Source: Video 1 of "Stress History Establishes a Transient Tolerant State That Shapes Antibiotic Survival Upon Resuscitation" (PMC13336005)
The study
The authors build a mother-machine type device, MMX, cast in PDMS, in which single E. coli lineages are held in narrow trenches. They film cells leaving starvation under beta-lactam antibiotics and follow the fate of each one.

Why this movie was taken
It is a technical test of trench design during cell loading, not a drug experiment. Three trenches stand side by side: left, a conventional mother machine trench; middle, an MMX-type trench with a smaller top chamber; right, the MMX design with its larger top chamber. The chambers lie beyond the closed end of the trench (top of frame) and are meant to use evaporation through the PDMS. The paper states that all experiments use E. coli MG1655 and that loading uses concentrated stationary-phase culture. The images are greyscale with no fluorescent marker described; they look like phase contrast, the paper's standard mode, but this is not stated for this movie. The printed clock runs from 00:00 to 30:00 (min:s), 91 frames, so about 20 s apart. Scale bar 5 µm.

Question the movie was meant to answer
How do cells enter and fill each of the three trench designs over 30 min, and does the design make a difference?

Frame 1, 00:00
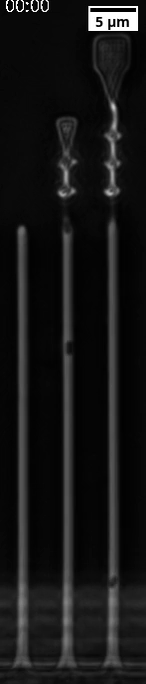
The system is a set of dead-end trenches, each about one E. coli cell wide, opening at the base into a channel where concentrated stationary-phase culture is supplied. These MG1655 cells have probably stopped dividing for lack of nutrients; starvation shortens E. coli (PMC4717247), and stationary cells are narrower than growing ones, which helps them slip into tight trenches (PMC5938360). Growth should add little over 30 min, so filling depends on transport. In the conventional trench a cell should enter mainly by diffusion, or by swimming if its flagella still work, although any dead end in PDMS also draws in some water through its own walls (PMC5938360). In the two MMX-type trenches, water lost around the end chamber should be replaced from the channel as well, giving a stronger inward flow that carries cells along; the narrow links beyond the closed end presumably pass liquid but hold cells back. A larger chamber should evaporate more and pull harder, which is what the comparison tests.

Loading has barely begun. The conventional trench holds no clear cell. The middle trench has one short, dark body, probably a cell about 1.5 µm long, roughly a third of the way down from the closed end, and perhaps another at that end. The large-chamber trench has one near its mouth. One frame cannot show whether they are moving, and so few cells say nothing yet about design.

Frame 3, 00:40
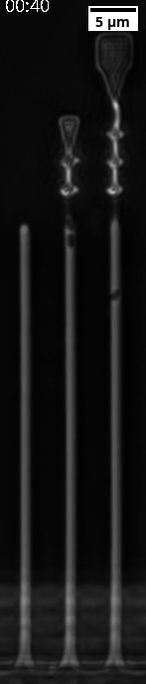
Fluid is being drawn inward through both MMX-type trenches and is carrying cells with it. The lone cell in the large-chamber trench travels from near the mouth to close to the closed end, about 31 µm in 40 s, at a nearly constant 0.8 µm/s. The cell in the small-chamber trench covers about 7 µm in the first 20 s, roughly 0.35 µm/s, then arrives just behind the dark body at the closed end, which makes that body more likely to be a cell too.

Diffusion would probably need tens of minutes to move a cell that far and would not hold one direction. Swimming is harder to exclude on speed alone: free E. coli moved at about 29 µm/s in one study, but were slowed by half in 1.4 µm tunnels, with speed extrapolating to zero near the cell's own width (PMC7214458). Slow, steady inward drift in both trenches still fits evaporation-driven flow best. The twofold difference in speed fits stronger pull from the larger chamber, though this is one cell per design. Both cells change tilt on the way, so they fit loosely and are not plugging the trench. The conventional trench remains empty.

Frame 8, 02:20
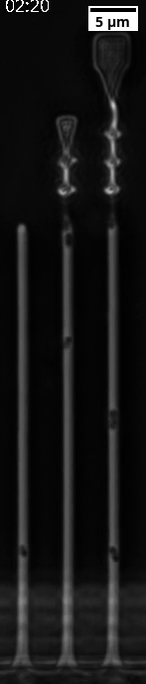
Inward transport is now delivering cells to all three trenches, at different speeds. In the large-chamber trench the first cell has reached the closed end by 01:00 and stays there. By 02:20 two more short bodies have entered, the deeper one possibly a pair or a dividing cell, and it moves about 17 µm in 20 s (0.85–0.9 µm/s). In the small-chamber trench a new cell advances about 10 µm per 20 s for three steps (0.5 µm/s) toward the two bodies held at the end. Repeat cells at similar speeds strengthen the case for flow set by chamber size.

The conventional trench also takes in a cell, which moves 5 and then 4 µm inward (about 0.2–0.3 µm/s). That fits a weaker flow drawn by water leaving through this trench's own PDMS walls, which should fade with depth. Two steps of this size could still be diffusion, so continued inward movement would decide.

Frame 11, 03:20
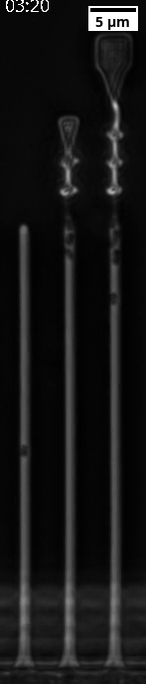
Evaporation keeps drawing liquid into the trenches, and cells now stack at the filter-like ends of both MMX types. In the large-chamber trench, the possible pair reaches the end by 03:00 with a second cell just behind it; a third follows, covering about 34 µm in 40 s. It still moves at about 0.75 µm/s after the others lodge, so these loosely fitting cells have not sealed off the flow. The small-chamber trench gains one cell, and no new one enters.

Between 02:20 and 02:40, the deeper body in the large-chamber trench moves about 15 µm and the shallower one about 19 µm. The small-chamber cell also slows, to about 0.25 µm/s, in the deeper part. Flow that weakens with depth suggests water is probably lost through the walls as well as the chamber, though cell size or position across the trench could contribute.

The conventional-trench cell advances another 11 µm, always inward, at about 0.18 µm/s. This favours weak wall-driven flow over the diffusion I had left open.

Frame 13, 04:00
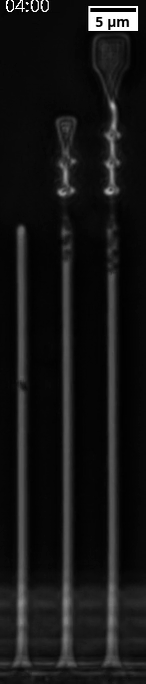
Evaporation-driven delivery finishes for the cells already inside the MMX-type trenches. By 03:40 the third arrival in the large-chamber trench has closed the last 3 µm or so and joined the loose stack at the filter-like end, now about 5 µm long. It then stays put, as the small-chamber stack does throughout, which suggests that inward flow presses the cells against the links. No new cell enters any trench, so loading is probably limited for now by how often a cell comes within reach of a mouth. With nothing drifting in the MMX-type trenches, their flow cannot be gauged.

The conventional-trench cell keeps moving inward, about 3.5 and then 3.3 µm, near 0.17 µm/s, while changing tilt. Such regular steps again favour flow over diffusion. However, flow drawn evenly through the walls of a closed trench should fall in proportion to the distance left, and this cell barely slows. Its last 16 µm will test that idea.

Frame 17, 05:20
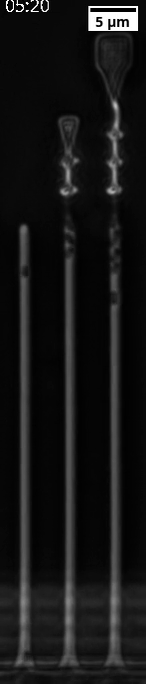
Inward flow persists in the large-chamber trench despite its stack of stationary-phase cells. A newcomer, just inside the mouth at 04:40, travels about 19 and then 16 µm in successive 20 s steps (0.95, then 0.8 µm/s), ending roughly 2 µm short of the stack. Earlier cells moved about as fast, so the stack still lets liquid through. The slower second step again fits flow weakening with depth. No cell enters the small-chamber trench, so its flow remains untested.

The conventional-trench cell nearly pauses, gaining 1 µm by 04:20, then advances about 4.8, 3.6 and 2.7 µm. Each later step covers about a third of the distance left, as flow drawn evenly through the walls would. The support is partial: that rate predicts faster movement earlier than I measured. Diffusion or brief wall contact could explain the uneven steps. By 05:20 this cell is about 5 µm from the closed end, and another may be at the mouth.

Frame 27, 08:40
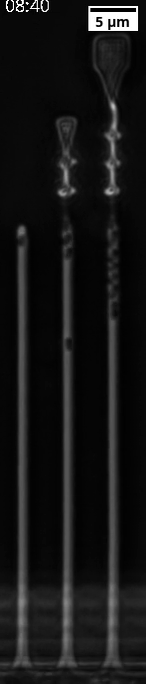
Evaporation still pulls liquid past both stacks of stationary-phase cells, and the two MMX types can now be compared directly. Between 07:40 and 08:00, a newcomer in the large-chamber trench moves about 16 µm (0.8 µm/s), while one at similar depth in the small-chamber trench moves about 10 µm (0.5 µm/s). This favours chamber size over changing conditions as the cause, and both speeds match earlier ones. The last tested cell, another arrival and the newcomer join the large-chamber stack, which doubles to about 10 µm by 08:40 and is still too loose to seal. The small-chamber newcomer holds its speed, so its slowing with depth is not consistent.

The conventional-trench cell closes to about 2 µm from the closed end by 06:00, near the wall-loss prediction, then wanders back and forth by up to 1 µm. Diffusion probably dominates there, where flow should vanish; MMX cells stay gathered against their links. The possible cell at its mouth does not enter.

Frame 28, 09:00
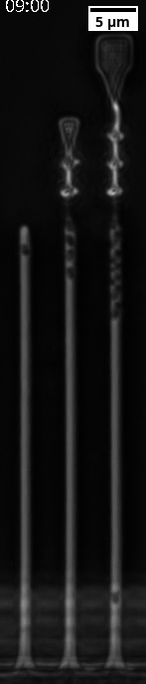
Inward flow in the small-chamber trench brings its newcomer home: the cell crosses the last 7–8 µm and lodges behind the earlier arrivals, lengthening that stack to about 5 µm. Its average of nearly 0.4 µm/s is a minimum, because it may have stopped before the frame was taken, so this step cannot show whether flow weakens with depth.

The large-chamber trench takes in another cell, now about 7 µm past the mouth and absent 20 s earlier. Its stack, still about 10 µm long, has neither grown nor loosened. One new position gives no speed, but entry continues at twice the stack length of its neighbour.

The conventional-trench cell slips about 1 µm back toward the mouth, to roughly 2.5 µm from the closed end. Outward movement against any inward flow supports diffusion as the main force there, and probably explains why this cell, unlike those held against the MMX links, never settles.

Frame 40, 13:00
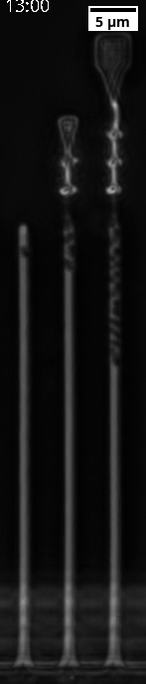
Evaporation continues to feed the large-chamber trench, where cells arrive in irregular bursts. The cell seen at 09:00 moves about 17 µm in 20 s (0.86 µm/s) and has lodged by 09:40. No cell then enters for about two minutes, which suggests supply at the mouth limits loading. The cell seen near the mouth at 11:40 covers about 18 µm by 12:00 (0.9 µm/s) and has joined by 12:20; two more bodies follow, the first at 0.8 µm/s and the second longer, possibly a pair. Both have lodged by 12:40, extending the stack to about 15 µm. These drift speeds match the first arrivals', so 10–11 µm of stacked cells has not noticeably slowed the liquid.

The small-chamber trench gains no cell. Its stack settles by about 1 µm to roughly 4 µm as cells change tilt, consistent with gentle pressing against the links.

The conventional-trench cell reaches the closed end by 09:40, then wanders about 2 µm back. This wider excursion strengthens the case for diffusion, though weak motility is not excluded, and no second cell follows.

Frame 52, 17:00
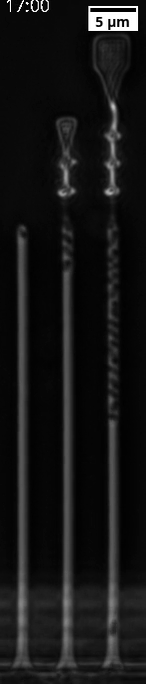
Evaporation keeps feeding the large-chamber trench, whose stack lengthens from about 15 to just over 20 µm. After more than a minute without arrivals, a cell near the mouth at 14:20 has lodged by 15:00, and another at the mouth then has lodged by 15:40. Each covers nearly 30 µm in 40 s, at least 0.7 µm/s. By 17:00 a longer body, possibly a pair, and a smaller one behind it have both joined, and another cell has entered. The smaller one drifts about 17 µm between 16:20 and 16:40 (0.84 µm/s), so a stack this long still lets liquid past.

The small-chamber trench gains none; its cells only change tilt. The stacks now differ about fivefold, more than the 1.6-fold speed difference explains. Stronger flow may capture passing cells disproportionately well at the mouth, but chance, or weakened flow in the small-chamber trench, untested since 09:00, could contribute.

The conventional-trench cell stays within 2–3 µm of the closed end. Its wandering fits diffusion but does not widen over many minutes, so a weak inward pull probably keeps it there.

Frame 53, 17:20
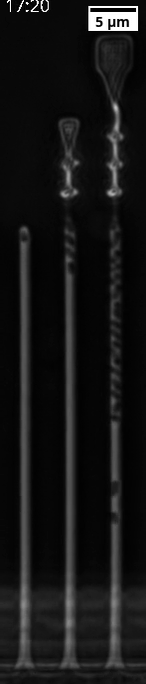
Evaporation still draws liquid briskly through the large-chamber trench, even past about 20 µm of stacked cells. The cell just inside its mouth at 17:00 has probably moved about 15 µm in 20 s (0.75 µm/s). An early cell that started from the same depth at 04:40, when the stack was only 5 µm long, covered about 19 µm in one step, so the stack may now add some resistance. Cells also differ in speed by about as much, perhaps because those nearer the trench axis ride faster liquid, so any slowing is modest.

A second, smaller body now follows about 3 µm behind. If it came in from the channel during this interval, it covered at least 15 µm, about as much as the leader. The body seen at 17:00 could instead have been two cells that have drifted apart. Neither has reached the stack, whose length is unchanged.

The small-chamber trench admits no cell; its outermost stacked cell only shifts and changes tilt. The conventional-trench cell stays near the closed end, its small shift within its usual wandering.

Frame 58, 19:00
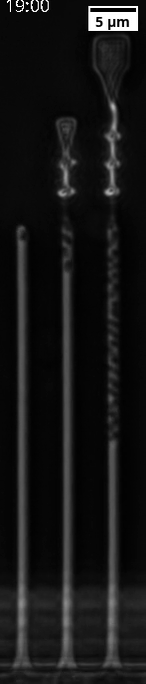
Evaporation-driven flow delivers both travelling cells to the large-chamber stack by 17:40, lengthening it by about 2 µm to roughly 22 µm. The leader covers about 6 µm and its follower 8–9 µm, so at least 0.4 µm/s; both may have lodged well before the frame, so this cannot reveal whether the stack slows the flow. Cells in its middle keep nearly the same slanted arrangement, probably held there by pressure from liquid still moving toward the links. Packed at a slant, the two newcomers add only about 1 µm each.

No further cell then enters any trench for about 80 s, which again points to irregular supply at the mouths and leaves the later flow untested. The few small-chamber cells keep changing tilt without lengthening their stack, so they remain looser than those in the long one.

The conventional-trench cell drifts about 1 µm toward the mouth by 18:20, then returns by 18:40, as diffusion would allow; weak motility is still possible.

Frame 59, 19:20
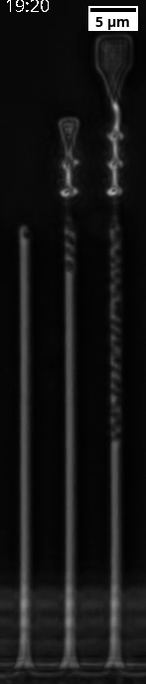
Loading pauses in all three trenches: no cell enters, and the large-chamber stack stays about 22 µm long, its outer end unmoved. It has now gone about 100 s without an arrival, still within the two-minute gap seen earlier, so this probably reflects chance supply at the mouth rather than a blocked trench. With no cell drifting, though, the flow past this longest stack remains unmeasured.

The few small-chamber cells rearrange into a more regular slanted series without lengthening or shortening their stack, as short rods narrower than the trench could do while gentle flow or diffusion jostles them. No cell body appears in the links or chambers of either MMX type, which supports the idea that the links hold cells back, even in the trench with the longer stack.

The conventional-trench cell remains at the closed end, with no shift beyond its usual wandering.

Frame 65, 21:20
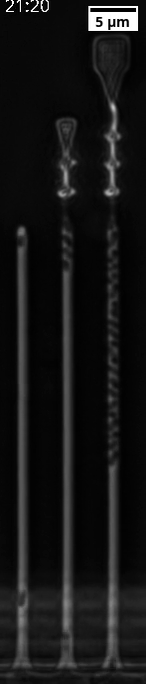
Evaporation-driven inflow still feeds the large-chamber trench, whose stack lengthens from about 22 to 25 µm by 21:00. A cell appears about 7 µm inside the mouth at 20:20, and a body sits about 7 µm deeper at 20:40. If these are the same cell, it moves at only 0.36 µm/s, half the usual rate, as a resistive stack might cause. However, the stack has already grown by slightly under 1 µm at 20:40, then gains nearly 2 µm more once the travelling body lodges. Two cells in succession are therefore more likely, the first covering about 15 µm in 20 s (0.75 µm/s), so strong slowing is not established.

The conventional trench admits its second cell, which advances nearly 4 µm by 21:20 (0.19 µm/s), close to the first cell's pace and again consistent with weak wall-driven flow. The first keeps wandering within about 1 µm of the closed end. The small-chamber trench also has a probable cell just inside its mouth, its first newcomer in over 12 minutes; the next positions can finally retest its flow.

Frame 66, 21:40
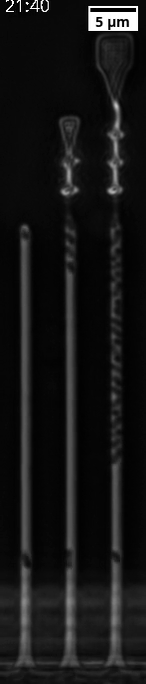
Evaporation still pulls liquid into the small-chamber trench: its newcomer is confirmed as a cell and moves about 8–9 µm inward in 20 s, at 0.4–0.45 µm/s. That is close to the 0.5 µm/s measured early on, so weakened flow, which I had left open, explains little of this trench's 12-minute gap in arrivals. Capture at the mouth and chance remain the likelier causes.

The second cell in the conventional trench advances another 4 µm (0.2 µm/s), again fitting a weak, steady draw through the walls, while the first stays within its usual wandering near the closed end.

The large-chamber trench takes in a cell, now about 11 µm past the mouth. If it entered during this interval, it averaged at least 0.55 µm/s. All three travelling cells now lie at nearly the same depth, so their next steps offer a side-by-side comparison of the designs, including whether the 25 µm stack slows its trench's flow. Neither stack has lengthened.

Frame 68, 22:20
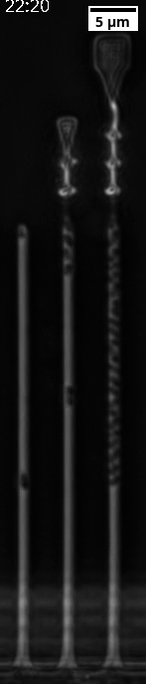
Evaporation-driven flow now carries cells through all three trenches side by side, and their speeds rank as the designs predict. From nearly equal depth, the conventional-trench newcomer advances about 5 and then 4 µm (0.25, 0.18 µm/s), and the small-chamber cell about 10 and then 8 µm (0.5, 0.4 µm/s). The large-chamber cell has probably lodged by 22:00, while another has entered and reached about 13–14 µm past the mouth, at least 0.65 µm/s. It joins by 22:20, bringing the stack to about 28 µm, so stacked cells still do not choke the flow, though modest slowing is possible.

Both freely drifting cells slow with depth, as loss through the walls predicts. The conventional newcomer covers 12–14% of its remaining distance per step, and its predecessor covered 11–14% at the same depths, so the two cells probably ride the same weak, wall-driven flow. Only deep in the trench did that predecessor move faster, about a third of the distance left per step. It now slips about 2 µm outward, then returns, consistent with diffusion near the closed end.

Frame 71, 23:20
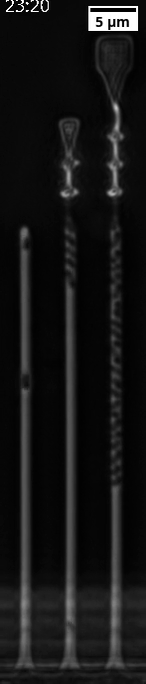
Inward flow carries the newcomers deeper in both the conventional and small-chamber trenches, and the small-chamber cell finishes its run. It moves about 7 µm by 22:40 (0.37 µm/s), slower than its earlier 0.5 and 0.4, so this cell supports flow weakening with depth. By 23:00 it has lodged, moving that stack's outer end from about 5 to 6.5 µm from the closed end. The cells then shift into a regular slant, probably as gentle pressure packs the short rods together. Another cell has probably entered behind it, about 4 µm past the mouth.

The conventional-trench newcomer advances about 5, 3 and 3 µm, roughly 13–17% of its remaining distance each time. Its predecessor covered about 15% per step at similar depth, so two cells now repeat the profile that evenly distributed wall loss would give; the mismatch is confined to the deepest part, where diffusion could add to the movement. That first cell still wanders about 1 µm near the closed end.

The large-chamber stack stays near 28 µm with no arrivals, leaving its flow untested.

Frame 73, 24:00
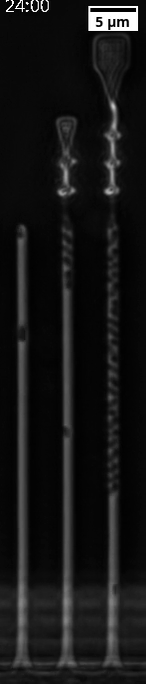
Evaporation-driven flow keeps drawing cells into both MMX types, and it may weaken with depth in the small-chamber trench. The cell that had probably entered there is confirmed: it travels nearly 13 µm by 23:40 (0.64 µm/s), the fastest step yet in this trench, then about 8 µm (0.4 µm/s). It drifts freely throughout, so this fits water loss along the walls as well as through the chamber. Two earlier cells, however, held about 10 µm per step until 13 µm from the closed end, so one cell's slowing does not settle it. The 6 µm stack ahead does not lengthen; its outermost cell only swings upright.

The large-chamber trench admits a cell, about 10 µm past the mouth at 23:40, which lodges by 24:00 and extends the stack by about 1 µm to roughly 29 µm. It covers the last 8 µm at no less than 0.4 µm/s, so modest slowing stays untested. Another cell has already followed, 7–8 µm in.

The conventional-trench newcomer advances about 2.5 µm per step (0.13 µm/s), 14–18% of its remaining distance, again matching wall loss. Its predecessor returns to the closed end, within its usual wandering.

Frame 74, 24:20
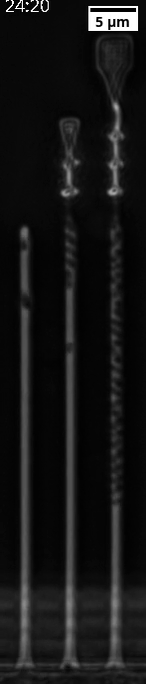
Evaporation-driven flow carries the small-chamber cell a further 9 µm or so (0.46 µm/s), slightly faster than its last step. Its steps of 0.64, 0.4 and 0.46 µm/s give an uneven decline with depth, in which movement across the trench, between faster liquid on the axis and slower liquid by the walls, or diffusion could play a part. It ends about 6–7 µm short of an unchanged stack.

The large-chamber follower has probably lodged, lengthening that stack by about 1 µm to roughly 30 µm. It crossed nearly 10 µm, at least 0.48 µm/s, so liquid still passes.

The conventional newcomer speeds up, gaining about 3.6 µm (0.18 µm/s), nearly a third of its remaining distance, much as its predecessor did at this depth. Wall loss alone cannot make flow faster toward a closed end, so diffusion, position across the trench or weak motility probably adds to it. The first cell slips about 1 µm outward, as before.

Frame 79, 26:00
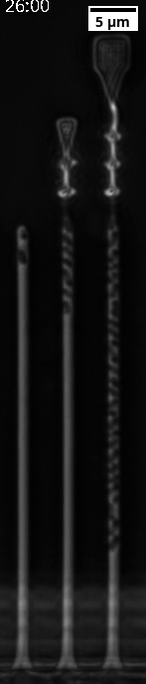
Evaporation-driven flow gives its clearest depth profile yet in the small-chamber trench. A newcomer there moves about 10, 9 and 7 µm in successive steps (0.49, 0.43, 0.36 µm/s). Pooled with the earlier cells, speeds average about 0.53 µm/s near the mouth and 0.32 µm/s within 15 µm of the closed end, so flow does weaken with depth, although single cells vary. Extrapolated to the stack, this newcomer's decline leaves roughly 0.3 µm/s, probably mostly the chamber's own pull. The rate of decline broadly resembles that inferred from the conventional trench (about 15% of remaining distance per step), so similar wall loss may add to each trench's flow. This cell and its predecessor both lodge, lengthening that stack to about 9 µm.

The large-chamber trench admits two bodies together, which lengthen the stack by about 3.5 µm and so may be three cells, then a further one. All have probably joined by 26:00, extending the stack to nearly 35 µm, so liquid still passes.

The conventional newcomer loses its burst of speed, gaining 1–2 µm per step before stopping beside its predecessor. Both sit within about 4 µm of the closed end, so even this trench slowly accumulates cells.

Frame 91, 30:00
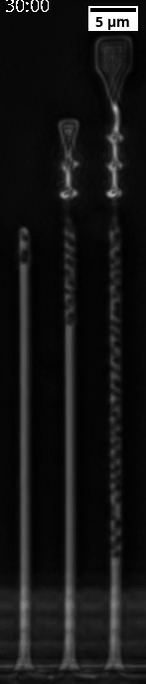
Evaporation-driven flow still works in both MMX types at the start of this interval. In the large-chamber trench, a probable cell at the mouth at 26:20 has joined the stack by 26:40, covering about 12 µm in 20 s (at least 0.6 µm/s), so nearly 35 µm of stacked cells still lets liquid past. The stack gains just under 1 µm, then holds near 35 µm for over three minutes. This longest gap could be chance supply or the stack's resistance; no later drifting cell tests which. Such steady length indicates negligible growth, so transport has done the filling. In the small-chamber trench, a cell seen near the mouth at 27:40 travels about 10, 9 and 9 µm in successive steps (0.52 to 0.46 µm/s) and lodges by 29:00, bringing that stack to nearly 10 µm. The links and chambers still show no cells.

In the conventional trench, two cells only jostle near the closed end. By 30:00, cells occupy about three-quarters of the large-chamber trench and a fifth of the small-chamber one. The fivefold difference at 17:00 has narrowed to under fourfold, and since then the large-chamber stack has gained only about 2.6 times as much as the other, so chance probably exaggerated the early gap, though it still exceeds the speed ratio. Design seems to matter, with only one trench each.

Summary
Stationary-phase E. coli are carried into dead-end trenches by liquid probably replacing water that evaporates through the PDMS. Narrow links beyond the MMX trenches let liquid pass and hold cells back. Drift begins within 40 s: usually 0.73–0.98 µm/s in the large-chamber trench, about 0.3–0.64 in the small-chamber one and mostly 0.1–0.26 in the conventional one. The paper describes conventional loading as diffusion-based, but both cells here took only inward steps until they neared the closed end, so loss through the trench's own walls, known in PDMS dead ends (PMC5938360), probably supplies a weaker flow.

Large-chamber arrivals come in bursts. That stack grows from about 5 µm (04:00) to 10 (08:40), just over 20 (17:00), 28 (22:20) and 35 µm (26:40), then holds. The small-chamber stack stays near 4–5 µm from 09:00 to 22:20, reaching nearly 10 µm by 29:00. The conventional trench admits two cells, which wander near its closed end.

Stacks between arrivals do not measurably lengthen, so transport rather than growth does the filling. Evaporation itself is inferred; no frame shows it directly.

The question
Cells enter singly or in small groups, drift inward and accumulate from the closed end. Design appears to matter: by 30:00 cells occupy about three-quarters of the large-chamber trench, a fifth of the small-chamber one and under a tenth of the conventional one. The side-by-side comparisons at 07:40–08:00 and 21:40–22:20 show that transport speeds differ under the same conditions, and 17:20 and 30:00 show the filling difference.

The answer is partial. The ranking is clear here, but there is one trench of each type, arrivals are irregular, and chamber size is not the only difference from the conventional trench. Stacked cells slow the liquid only modestly: drift from similar depths averages about 0.9 µm/s up to 09:20 and 0.8 between 11:40 and 17:20, with much variation between cells. A probable cell still joined a nearly 35 µm stack at 26:40; whether the pause after that reflects resistance or chance is unresolved.

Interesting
1. Short cells pack in a regular slant in the small-chamber stack (23:20, 30:00) and the middle of the large-chamber one (17:20), with more staggered stretches elsewhere. Starved rods, about 1.5 µm long at the start of the paper's second video and narrower than growing cells in other work (PMC5938360), probably tilt under gentle pressure. The slant is certain, its cause is not. Stopping evaporation with humid air should loosen it; regrowth would show whether neighbours hinder elongation or confuse lineage tracking.

2. Final stack lengths differ nearly fourfold, while drift speeds differ about 1.6- to 1.8-fold. Stronger flow may capture cells better at the mouth, or chance may dominate. My confidence is low. Many replicate trenches, with passing cells counted in the channel, would separate these.

3. The first conventional cell keeps wandering within 3 µm of the closed end, while MMX cells stay gathered. Its wandering does not widen over 15 min, which suggests diffusion held in check by weak inflow; weak motility is possible, and a non-flagellated mutant would test this. Continued drift past long stacks suggests that cells are bathed in moving liquid. Calculations for conventional PDMS trenches predict little effect of such inflow on small molecules but accumulation of proteins at the closed end of long ones (PMC5938360), so small antibiotics should still spread mainly by diffusion, while larger solutes could build up; fluorescent dyes of different sizes would show this.

